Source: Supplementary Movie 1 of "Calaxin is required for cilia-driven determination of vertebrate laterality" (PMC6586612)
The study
Calaxin, encoded by Efcab1, is a calcium-binding protein associated with the outer dynein arms that drive cilia and flagella. The authors made mice and zebrafish lacking it and examined sperm flagella and several kinds of cilia.

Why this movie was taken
It is one of a pair (Movies 1 and 2) made to compare sperm from control and Efcab1 knockout mice. The file's caption gives no genotype; from the order this is probably the control (likely Efcab1+/-), but that is not certain. Sperm from the cauda epididymis were suspended in TYH medium and filmed in a warmed chamber 20 µm deep, by phase contrast with a 10× objective. There is no fluorescent marker; brightness is optical contrast only. Single panel. The methods give recording at 500 frames per second; whether the file keeps every frame is not stated, and no clock is printed. The white bar is a scale bar whose length is not given.

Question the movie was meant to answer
How do these sperm swim, and how do bends form and travel along the flagellum?

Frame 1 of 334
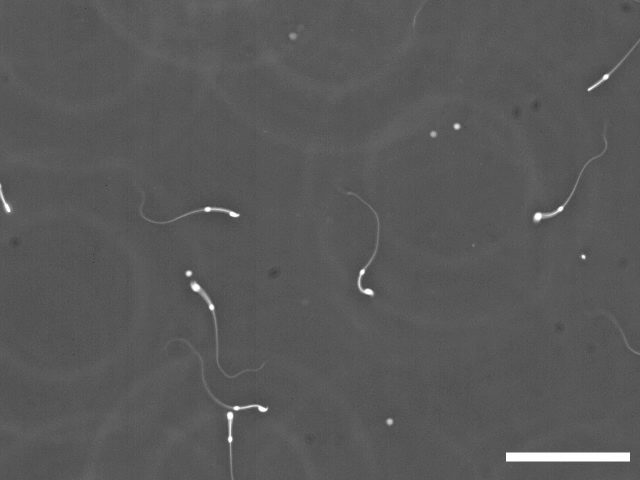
These are mouse sperm from the cauda epididymis, nearly all with a hooked head pushed by a single flagellum. The flagellum at the upper right edge is the exception: its midpiece is in sharp focus but ends bare, so this cell has probably lost its head. The thick, refractile midpiece holds the mitochondria packed around the 9+2 axoneme. The bead at its far end is probably the cytoplasmic droplet, a remnant of sperm maturation, and beyond it the thinner principal piece tapers toward the tip. In flagella generally, dynein arms use ATP to slide neighbouring doublet microtubules. Sliding restrained at the base and along the axoneme becomes bending, and switching activity between opposite sides sends alternating bends toward the tip, driving the cell head first. Outer arms mainly supply power and beat frequency. Calaxin binds calcium and associates with these arms, so the comparison asks whether its loss alters how bends form or travel; these cells are probably the control.

Several flagella are caught with bends at different places: one sperm's midpiece is sharply curved just behind the head, while others carry opposing curves along the principal piece. This spread of shapes fits cells beating independently at different phases. Two flagella look nearly straight over the parts in view, which could be a moment in the stroke or an inactive cell. One frame cannot establish motility; following the bends will.

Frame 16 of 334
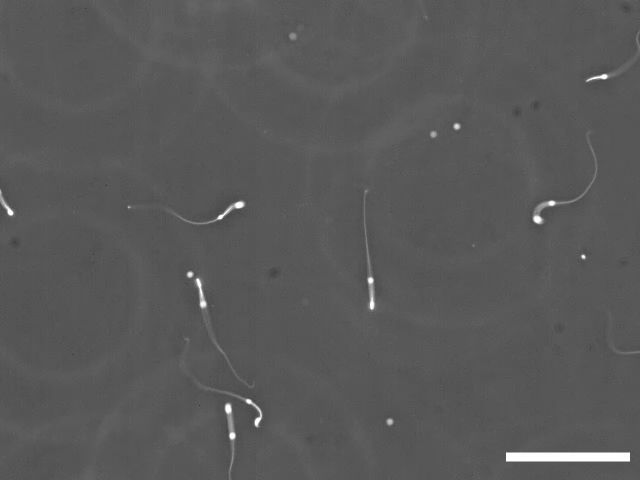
These flagella are actively beating: bends start near the head and travel toward the tip, as expected if dynein-driven sliding switches sides in sequence along the axoneme. In the left sperm, the midpiece reverses its curvature and the new bend passes beyond the droplet into the principal piece, while the older bend runs toward the tip and fades. The central sperm unwinds its sharp midpiece bend as its principal-piece bend runs out distally, leaving it almost straight, so straightness here is a phase of the beat. The right-hand sperm and the lower hooked one instead tighten their midpiece bends. The heads swing as the midpieces bend, but net progress is still small.

The two nearly straight cells noted earlier now curve, so they are not rigid. Flagellar segments blur and sharpen and head profiles change, suggesting out-of-plane beating or rolling. The left sperm covers roughly half a beat; if every 500-per-second frame was kept, that took about 30 ms.

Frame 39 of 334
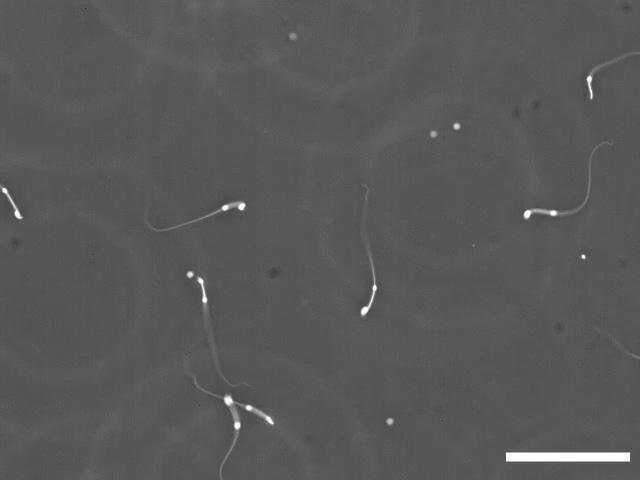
The beat alternates quick switches with slower bend build-up. The lower hooked sperm throws open its midpiece bend within about four frames, swinging its head outward, then slowly curves again. The right-hand sperm unwinds more gradually and starts a slight opposite bend while the older one moves into its distal principal piece. The central sperm winds up its straight midpiece. By the end this bend opens near the head and shifts toward the droplet, as expected when active sliding passes down the axoneme.

Bends do not travel at constant speed: the left sperm's bend reaches the distal principal piece quickly, then lingers while its midpiece recurves. Probably opposing dynein sets take over once curvature or load builds, with outer dense fibres storing elastic energy, but this movie cannot test that.

The sperm beside the small round body hardly moves its head while its tail tip undulates, so it may be stuck. Net swimming remains slight over these roughly 46 ms, if no frames were dropped.

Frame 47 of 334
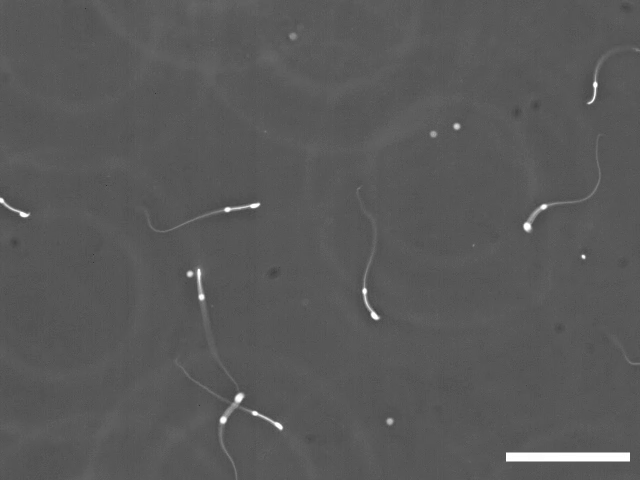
The central sperm shows one handover from bend to opposite bend. Its midpiece straightens by about frame 42 and then curves the other way, while the old bend passes the droplet into the principal piece, leaving an S-shaped flagellum. Dynein-driven sliding has probably switched sides near the head before the earlier bend finished travelling. The right-hand sperm builds up the opposite midpiece bend it had begun, as its older distal curve runs off the tip.

The left sperm opens its tight midpiece only slowly until frame 44, then nearly straightens within about two frames (4 ms if none were dropped), while its distal bend barely moves. Stored elastic energy could add to dynein force here, but the midpiece also sharpens, so rolling or movement out of plane may exaggerate the snap.

The sperm beside the round body shifts its head slightly as its midpiece straightens, so it is not rigidly fixed, though tethering remains possible. Elsewhere, heads mostly swing side to side rather than advance.

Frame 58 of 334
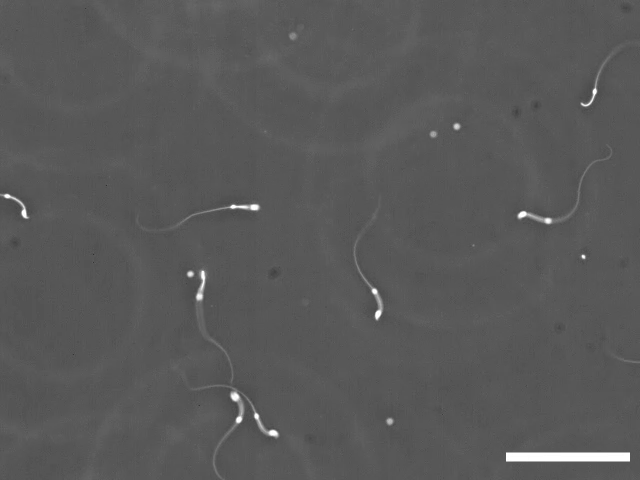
The right-hand sperm carries a full train of alternating bends, as expected if dynein-driven sliding keeps switching sides near the head before earlier bends reach the tip. Its midpiece straightens by about frame 51 and curves the opposite way. By frame 58 that new bend is passing the droplet, the former midpiece bend has reached the middle principal piece, and the older one survives only as a hook at the tip.

The central sperm reverses its midpiece again, passing straight at around frames 51–53. Its last such pass was near frame 42, so a half-beat takes about ten frames, or 20 ms if none were dropped. The lower crossing sperm also reverses its midpiece and the upper one bends its nearly straight midpiece strongly, so the overlap does not block beating.

The sperm beside the round body sends new curves down its principal piece with little head movement, still compatible with tethering. The left sperm's head profile broadens while its bends stay shallow, probably from rolling. Net advance remains slight.

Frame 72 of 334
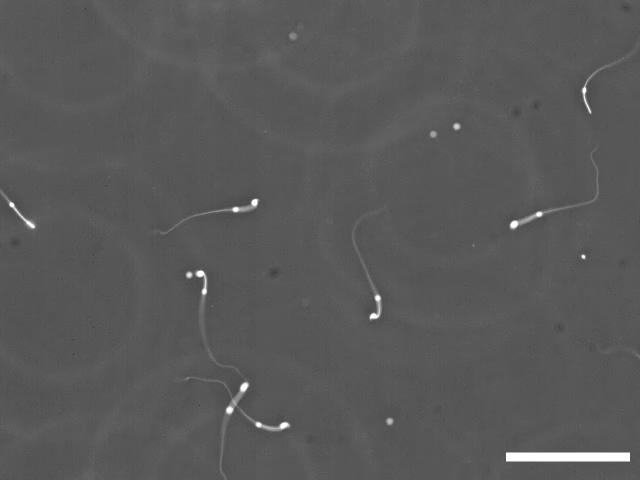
Midpiece bends are now being held and then released abruptly, each cell on its own schedule. The sperm at the upper right edge keeps a tight hook until about frame 63, is straight by 65, and then curves the opposite way. The left-edge sperm opens between 67 and 70, and the lower hooked crossing sperm between 70 and 72, its head swinging outward. Dynein probably bends the stiff midpiece against rising elastic resistance until the opposing set takes over, with recoil hastening the opening.

In the right-hand sperm, the bend beyond the droplet travels to the middle principal piece and sharpens, while the midpiece curves behind it and then straightens.

The central sperm instead keeps tightening the midpiece bend begun around frames 51–53, so my ten-frame half-beat does not hold for both directions: this one already exceeds about 19 frames, suggesting an asymmetric beat. The sperm beside the round body pivots its head almost in place as its midpiece curves, but its droplet moves headward by about a quarter of a midpiece meanwhile, so light contact with that body fits at least as well as tethering.

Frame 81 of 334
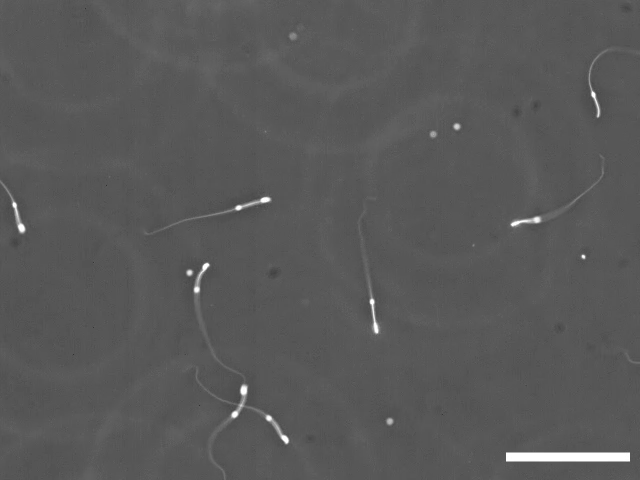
Several cells now complete the switch between opposing bends. As the midpiece bend releases, sliding probably passes to the opposing dynein set. The central sperm's hook opens mostly between frames 75 and 79, leaving the midpiece straight by about 79. Its half-beats therefore last about 10 and 27 frames, confirming asymmetry. The full cycle is about 37 frames, roughly 13–14 beats per second if none were dropped. The older principal-piece bend flattens down to a small kink near the tip. The left sperm also straightens, but more gradually.

The lower hooked crossing sperm passes straight near frame 75 and then curves the opposite way, while its earlier bends move toward the tip. The right-hand sperm's bend runs into its distal principal piece as its head profile narrows, consistent with rolling.

The sperm beside the round body reverses its midpiece around frames 77–79, swinging its head clear while that body stays put. This weakens my suggestion of tethering at the head. Its tail tip remains by the crossing sperm's head, so contact there is possible but unproven.

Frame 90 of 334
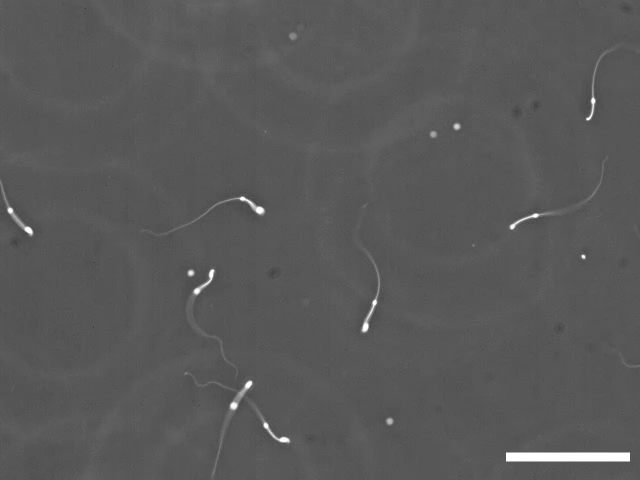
The central sperm makes another brief half-beat, probably one episode of sliding by the dynein set opposing its held hook. Straight near frame 79, its midpiece curves by 84; that bend passes the droplet around 87 and sits in the proximal principal piece by 90, with the midpiece almost straight again. This again takes about ten frames (20 ms if none were dropped), like the short half-beat at 42–52. In projection, however, the new bend lies on the same side as the hook just released, not opposite it. The cell has probably rolled about half a turn, so the side we see does not by itself tell which dynein set is active.

The lower hooked crossing sperm passes straight again near 82, only seven or eight frames after its previous reversal, and then re-hooks as small bends crowd into its thin distal tail. The left sperm leaves its straight phase as a new midpiece bend moves to the droplet.

The sperm beside the round body tightens a bend beyond its droplet while opposite curvature appears near its head. Its tail tip now lies slightly apart from the crossing sperm's head, making firm attachment there less likely. Heads still mainly swing.

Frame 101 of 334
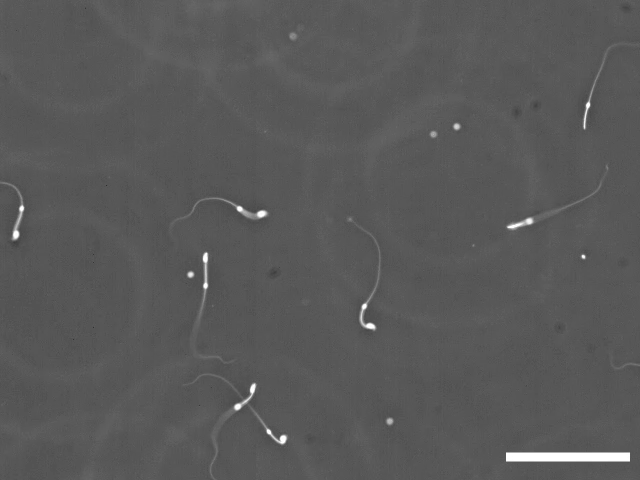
The central sperm enters the slow half of its beat again, probably as the longer-acting dynein set re-engages. From near straight around frame 90, its midpiece curves steadily and is strongly hooked by 101, while the preceding bend moves along the principal piece. The previous long bend began near frame 52, so onset to onset takes about 38 frames, in line with the earlier 37. This hook faces the opposite way from those near frames 35 and 72, which fits the half-roll suggested by the last short bend. In other mouse sperm, rolling is timed to the beat and turns an asymmetric stroke into a roughly straight path [PMC4354980].

The sperm beside the round body shows bend propagation most clearly: the curve just beyond its droplet runs into the distal principal piece and narrows to a sharp turn, while the midpiece unwinds to straight by 101. Probably the thinner distal flagellum is flexible enough to bend more tightly. Its tip is now well clear of the crossing sperm's head, further weakening the tethering idea.

The left-edge sperm sends a new midpiece bend past its droplet, the left sperm starts an opposite midpiece curve, and the upper-right sperm's hook opens mainly between 95 and 99.

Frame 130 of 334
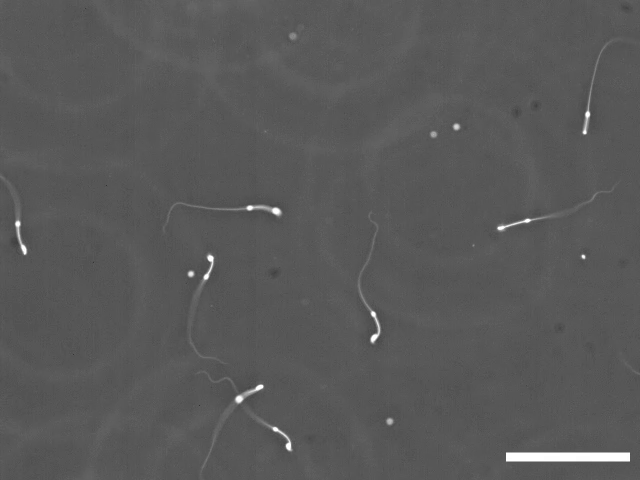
Several cells are releasing a long-held midpiece bend and building the next, probably as sliding passes between dynein sets. The central sperm's hook opens mainly between frames 106 and 115. Its long half-beat therefore lasts about 25 frames, and about 35 frames separate this opening from the one near 79, close to before. The released bend moves along the principal piece; the midpiece stays nearly straight until about 123 and by 130 hooks again, facing the opposite way from the last hook. The short half-beat expected in between is hardly visible, probably because the cell rolled and turned it edge-on.

The lower hooked crossing sperm does the same: after re-hooking near 82, it opens by 111, about 29 frames against seven or eight for its previous opposite phase. It then looks almost straight before hooking on the other side by 130.

The left sperm builds its hook until 115, holds it, then reverses by 130. The right-hand sperm's midpiece lengthens in projection, suggesting out-of-plane motion rather than stalled bending. Droplets in the left, left-edge and central cells have shifted slightly headward, hinting at net advance, though swinging contributes.

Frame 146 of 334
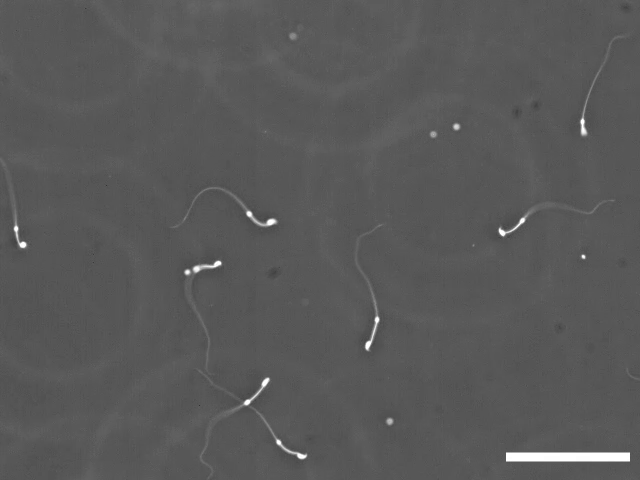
The left sperm shows a bend passing from stiff midpiece to thinner tail, as expected when active sliding moves down the axoneme. Its midpiece arch crosses the droplet near frame 135 and becomes a rounder, deeper arch in the principal piece, while the midpiece straightens and then curves the opposite way by 146.

The central sperm holds its hook until about 141, then nearly straightens by 146. This hook is deepest near 138, about 33 frames after the last one and facing the other way, so a beat of roughly 35 frames continues while the cell rolls about half a turn each time. The lower crossing sperm opens its hook at 141–143 and reverses.

The right-hand sperm regains midpiece curvature and a hooked head profile, supporting rolling rather than stalling, while the upper-right midpiece foreshortens. The neighbouring round body shifts slightly as its sperm's droplet approaches, so it is probably loose and moved by flow or contact, not an anchor.

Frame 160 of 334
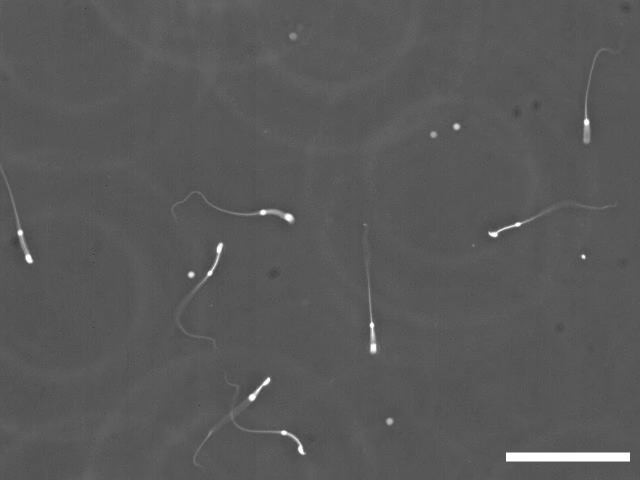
The central sperm has probably rolled so that its beat plane lies edge-on to us, hiding bends that dynein may still be making. Its S-shaped principal piece collapses into an almost straight line by 158–160, while the visible flagellum shortens by about a fifth, its distal part blurs, the tip ends in a bright dot and the head profile becomes blunt. At frame 16 the equally straight flagellum kept nearly its full length, so that one still reads as a beat phase.

The lower hooked crossing sperm reverses its midpiece again at about frame 150, roughly seven frames after its last reversal. That matches its brief phases at 75–82, so one half of its beat is consistently short. Its principal-piece bend deepens and draws the tail tip inward.

The left sperm's midpiece passes straight near 155 and recurves as its older arch tightens distally. The right-hand sperm holds its hook until about 155, then opens it within a few frames. The left sperm's droplet also moves headward, suggesting modest advance.

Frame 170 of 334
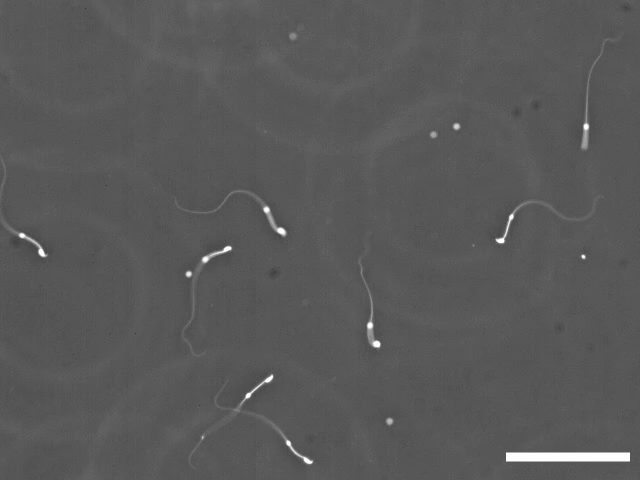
The flagella keep handing midpiece bends on to the principal piece. The right-hand sperm forms a midpiece curve by frame 163, and the curve crosses the droplet around 165–167. By 170 it is a wide arch in the proximal principal piece, with an opposite curve ahead of it and the midpiece straight again. The left sperm makes the same transfer nearly in parallel. Dynein-driven sliding probably passes from segment to segment, as before.

The central sperm's bends reappear, first distally by 162 and then in the midpiece from 165. Its dyneins had therefore not shut down for long, which supports the edge-on reading, although its midpiece still looks foreshortened.

The sperm beside the round body reverses its midpiece near 162–163 and hooks by 170.

The lower hooked crossing sperm opens near 167, about 17 frames after re-hooking, where earlier holds lasted 20–30. The brief half of its beat recurs at six to eight frames, so the asymmetry persists and the held half is what varies. The upper-right flagellum's bare front end moves forward, but its tail also extends backward, so this is not clear advance.

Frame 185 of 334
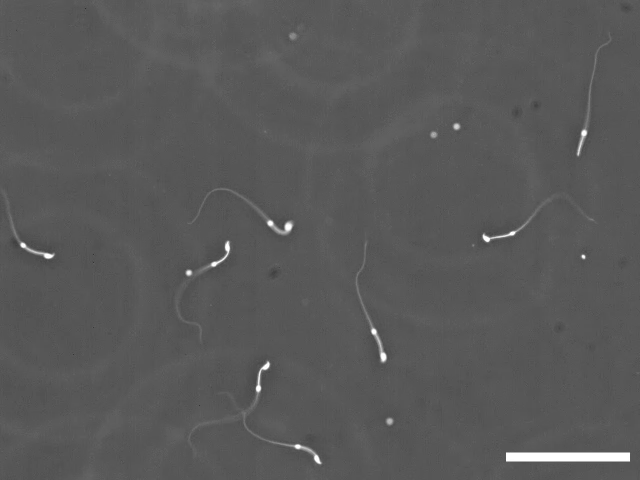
Several flagella now pass a midpiece bend into the principal piece while the opposite bend starts behind the head, as expected if dynein-driven sliding switches sides there before the first bend has travelled out. The upper crossing sperm shows it in sequence: its straight midpiece curves by frame 177, the bend reaches the droplet around 180, and by 185 it lies in the proximal principal piece while the midpiece just behind the head already hooks the other way. The right-hand sperm hooks and almost straightens within these 15 frames (30 ms if none were dropped). The left sperm instead keeps tightening its midpiece as its older arch moves tailward.

The central sperm's midpiece lengthens in projection, its head profile narrows, and a principal-piece bend sharpens by 185, so it has probably rolled back toward our plane, supporting the edge-on reading. Its droplet also shifts headward, consistent with net advance.

The sperm beside the round body swings its flagellum past it without visibly moving it, so the two are probably not firmly attached, perhaps lying at different depths.

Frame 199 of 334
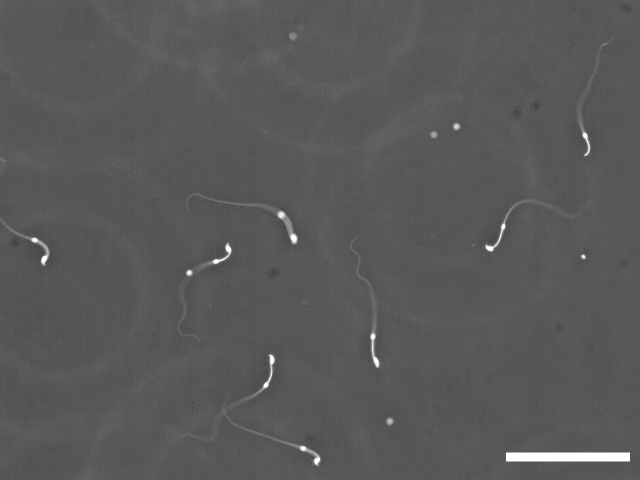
Two parts of the central flagellum are bending on different length scales. The midpiece curves by frame 190, passes that bend beyond the droplet by about 194, and shows the opposite curve by 199. The transferred bend is then broad in the proximal principal piece, while the distal tail crowds into short, tight waves. Probably the stiff midpiece and thick outer dense fibres permit only wide arcs, whereas the thin distal axoneme bends sharply under dynein force and drag. The return of clear bends further supports the edge-on reading. Head and droplet both shift headward, so this cell probably advances slightly.

The left sperm releases its hook between 187 and 192 and recurves by 199, while its older arch shrinks into a hook at the tip; its midpiece stays blurred and its head broad, suggesting it lies partly out of focus or plane. The right-hand sperm sends a bend from the droplet into a wide arch.

The lower crossing sperm and the sperm beside the round body hold their midpiece curves for the whole interval, yet the latter's principal-piece bend keeps travelling, so a held midpiece does not mean a stalled flagellum.

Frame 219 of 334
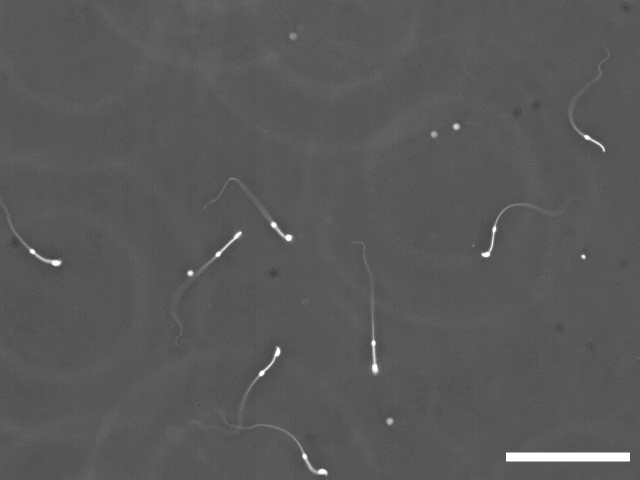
Two flagella each make a rapid midpiece sweep and hand the bend on almost together. The upper crossing sperm's midpiece straightens by frame 202, hooks to the opposite side by 212, and opens again by 216 as the bend passes the droplet. The headless upper-right flagellum is straight at 206, and by 219 its new bend is a broad principal-piece arch, with opposite curvature at the bare front of its midpiece. Its bends therefore arise and travel without a head to work against. Formation and handover take about 13–16 frames (26–32 ms if none were dropped), probably one episode of dynein-driven sliding moving down the axoneme. In the upper crossing sperm this is the longer half of the beat; its opposite phases last only five to eight frames.

The sperm beside the round body keeps its midpiece hooked until about 212, then straightens it by 219. Its principal-piece bend travels throughout, further separating midpiece holding from distal propagation.

The central sperm again looks nearly straight, with a foreshortened midpiece and narrowed head around 209–216, resembling frame 160. Repeated edge-on views support rolling, although its shallow bends could also contribute. Its droplet shifts farther headward, consistent with net advance. The left sperm's blurred midpiece sharpens as its bend passes the droplet, supporting motion out of plane.

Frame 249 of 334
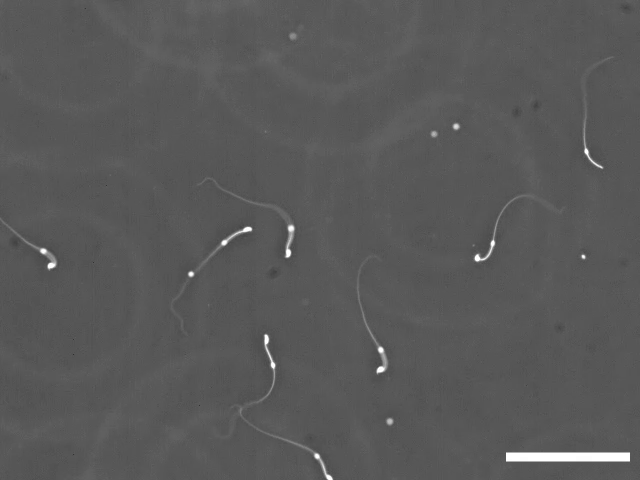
Repeated bends carry these sperm forward, probably because tailward waves push more fluid back than the recovery of each stroke returns. The upper crossing sperm begins the same midpiece hook near frames 223 and 245, so its cycle is about 22 frames (23 beats per second if none were dropped), faster than the central sperm's roughly 36. The right-hand sperm begins its hook near 215 and again near 236, about 21 frames apart, but holds the second one through 249. Holding a hook longer therefore lengthens the cycle, while its opposite phase stays at about eight frames. Both droplets lie farther headward at the matching phase, better evidence of advance than head swings.

The central sperm shows dynein-driven bending propagate cleanly: its midpiece curve at 224 is in the proximal principal piece by 234 and a broad distal arch by 249, with an opposite midpiece hook behind it. The left sperm holds its hook until 234, opens it by 239 and then reverses.

The round body stays put while the neighbouring flagellum bends across it, so they may overlap at different depths; contact remains unproven.

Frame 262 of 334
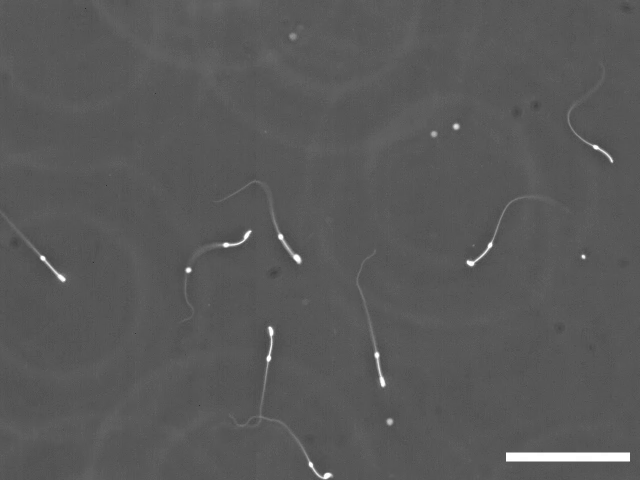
Bends that had been held in several midpieces now open suddenly, probably as the opposing dynein set takes over and stored elastic strain helps straighten the shaft. The left-edge sperm keeps its hook to frame 255 and is straight by 258. The central sperm opens over 255–260, and the right-hand sperm follows by 260–262. These cells lie far apart, so the near-coincidence is probably chance. The central sperm's midpiece and much of its tail stay long and sharp in view, with a distal kink, so this straightness looks like a true beat phase rather than an edge-on view.

The sperm beside the round body makes a clean handover: its midpiece curve crosses the droplet by about 255 and becomes a broad principal-piece arch, while opposite curvature builds behind the head. The round body stays on that flagellum and shifts slightly with the arch, which favours contact over my suggestion of different depths.

The upper-right sperm makes the same transfer, but the lower crossing sperm builds a new hook gradually.

